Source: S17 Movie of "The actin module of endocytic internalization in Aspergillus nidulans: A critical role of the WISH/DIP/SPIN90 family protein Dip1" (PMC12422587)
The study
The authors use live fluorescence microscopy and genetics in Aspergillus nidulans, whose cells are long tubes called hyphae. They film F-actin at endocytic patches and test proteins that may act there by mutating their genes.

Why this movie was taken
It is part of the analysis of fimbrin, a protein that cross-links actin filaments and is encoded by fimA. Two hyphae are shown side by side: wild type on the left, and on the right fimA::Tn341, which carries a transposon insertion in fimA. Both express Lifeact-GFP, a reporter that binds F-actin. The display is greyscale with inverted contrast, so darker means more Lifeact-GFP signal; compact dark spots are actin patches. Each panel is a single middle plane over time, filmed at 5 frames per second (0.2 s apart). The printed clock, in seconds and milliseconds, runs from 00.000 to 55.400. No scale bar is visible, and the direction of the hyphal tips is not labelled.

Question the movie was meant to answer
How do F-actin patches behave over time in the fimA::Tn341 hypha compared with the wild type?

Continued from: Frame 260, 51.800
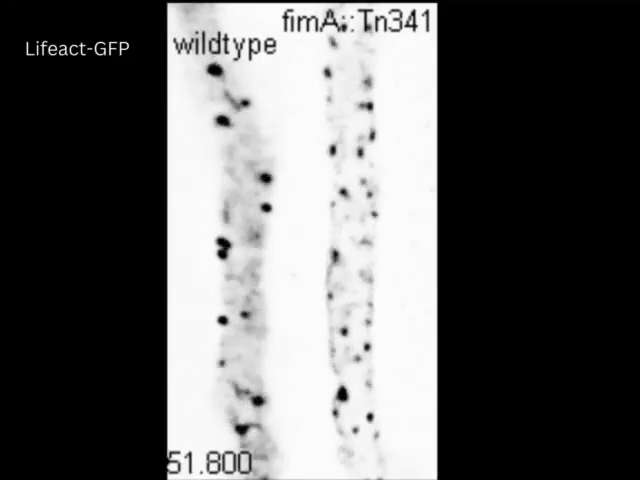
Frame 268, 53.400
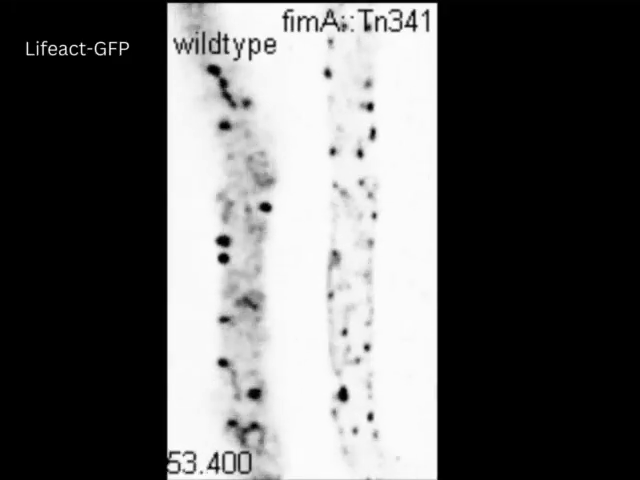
The wild-type hypha is redistributing F-actin between patches and filaments. A strong flank patch sheds a second focus that moves off along an adjoining strand, leaving a chain of foci by 53.400, probably carried on a cable, although the strand could itself be thickening. Elsewhere, a bent filament shortens into a neighbouring patch by 52.6, again suggesting that F-actin is gathered in. A faint cortical site strengthens within about 1 s, and from 52.8 a strand runs inward from it. The touching flank pair separates while both members stay strong, so they had not fused. Another flank patch fades to haze between about 52.6 and 53.4 with little displacement, so rapid loss need not follow visible inward movement, as my last comparison may have implied. A tailed patch opens into foci along a curved array.

The fimA::Tn341 hypha keeps its main flank-group patch fixed and strong. Two other patches lose F-actin over about 1-1.5 s, ending as weak foci or haze where they stood; one of them had been present for almost 30 s. Final disassembly can therefore be fairly quick even at a site that has long delayed it, unless a slight local focus change adds to the loss, since other small foci weaken at the same time. Reduced motility with prolonged residence remains the clearer difference.

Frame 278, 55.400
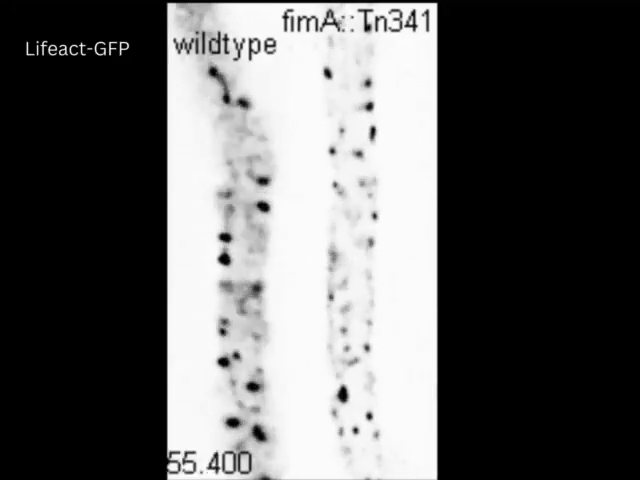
The wild-type hypha ends the movie still converting filamentous F-actin into patches. The curved array beside a strengthening cortical patch contracts by 54.4, then becomes a strong elongated patch on the opposite flank, and elsewhere a flank haze turns compact after 55.0. In the chain of foci, a strand now joins two separated foci, which supports travel along a cable, although the strand could also be remodelling. One flank patch, at the cortex since about 39 s, fades in place over about 2 s. Another falls to haze by 54.4, regains a focus by 55.0 and shows two by 55.4, so one cortical region may be reused, unless the patch briefly left focus.

The fimA::Tn341 hypha keeps its flank-group patch fixed and strong while several foci weaken and small ones strengthen, all in place. One other flank patch has now stayed continuously for more than 40 s, longer than any wild-type patch in this movie. Altogether, the mutant assembles and disassembles patches, but holds them longer and rarely moves them. Probably fimbrin cross-links help couple actin assembly to internalisation, but one middle plane per strain cannot show vesicle uptake or speak for the whole population.

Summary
Endocytic patches in these hyphae assemble branched F-actin at the cortex. Known work in fungi shows that this actin helps bend the membrane inward and is then dismantled; fimbrin cross-links its filaments. Lifeact-GFP shows both hyphae building compact patches from 00.000 onward.

The wild-type hypha assembled, moved and lost patches throughout. A typical longer-lived patch sat at the cortex for about 7 s, and about a third of these then shifted along or away from it before vanishing. One crossed toward mid-hypha by 18.2, and others moved inward but turned back (27.8-30.8, 45.0-48.0). Strands and curved filaments often adjoined patches, as at 30.800 and 55.400.

The fimA::Tn341 hypha also assembled and lost patches, but kept them longer and nearly always in place. The tight opening cluster faded member by member and was gone by about 30 s; the strong group seen from about 25 s lies at another site on the opposite flank. The main exception to immobility was a focus in that group that slid along the cortex by about a quarter of the hypha's width (26-28).

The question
The movie answers it for these two hyphae. Among patches followed from appearance to loss for at least 3 s, median lifetime was about 6.5 s in wild type and 13 s in fimA::Tn341. About a third of all followed mutant patches lasted 16 s or more, against almost none in wild type. Displacement beyond a fifth of the hypha's width was seen in just over a quarter of wild-type patches and in about 3-4% of mutant ones. A second wild-type hypha recorded with the same reporter gave a similar median, about 6 s. The mutant still disassembles actin, sometimes within 1-1.5 s (near 53), so at some sites the start of disassembly seems delayed rather than its rate slowed.

This matches budding yeast lacking fimbrin (Sac6), where actin patches last longer and move less, and softer networks are thought to transmit force poorly, leaving failed patches in place (PMC6834286). Poor coupling of actin assembly to internalisation is therefore the likely reading, but membrane uptake was not imaged. One mutant hypha, one plane, fragmented tracking of fast wild-type patches and possible focus changes limit the size of the difference.

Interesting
1. Wild-type patches travel beside, or are joined by, F-actin strands (30.800, 55.400). Cables may carry or tether vesicles, and fimbrin loss may disturb them. Confidence is moderate for the association, low for transport. In this species tropomyosin marks tip-derived cables but not patches, and much Lifeact can slow actin dynamics (PMC4860496), so neither marker alone would settle it. Test: fast volumetric imaging of Lifeact at low expression with FM4-64, and formin or myosin inhibition.

2. One mutant flank patch appears at about 11 s and stays to 55.400, never falling below about 65% of its peak signal. It was continuously present in the plane rather than returning after gaps, which fits a stalled patch, although rapid filament turnover or overlapping rounds at one site would look the same. Continuity is secure; the mechanism is uncertain. Test: track a coat protein with Lifeact and bleach the patch, asking whether its actin still exchanges and its coat persists.

3. Many late mutant foci look smaller and weaker than wild-type patches (55.400). More numerous stalled patches could compete for a limited actin pool, as proposed for yeast (PMC6834286). Confidence is low, because patch contrast declines over the movie in both hyphae and expression, focus and display scaling could differ. Test: quantify integrated patch intensity at matched exposure and Lifeact expression, with tagged Arp2/3 and fimA complementation.

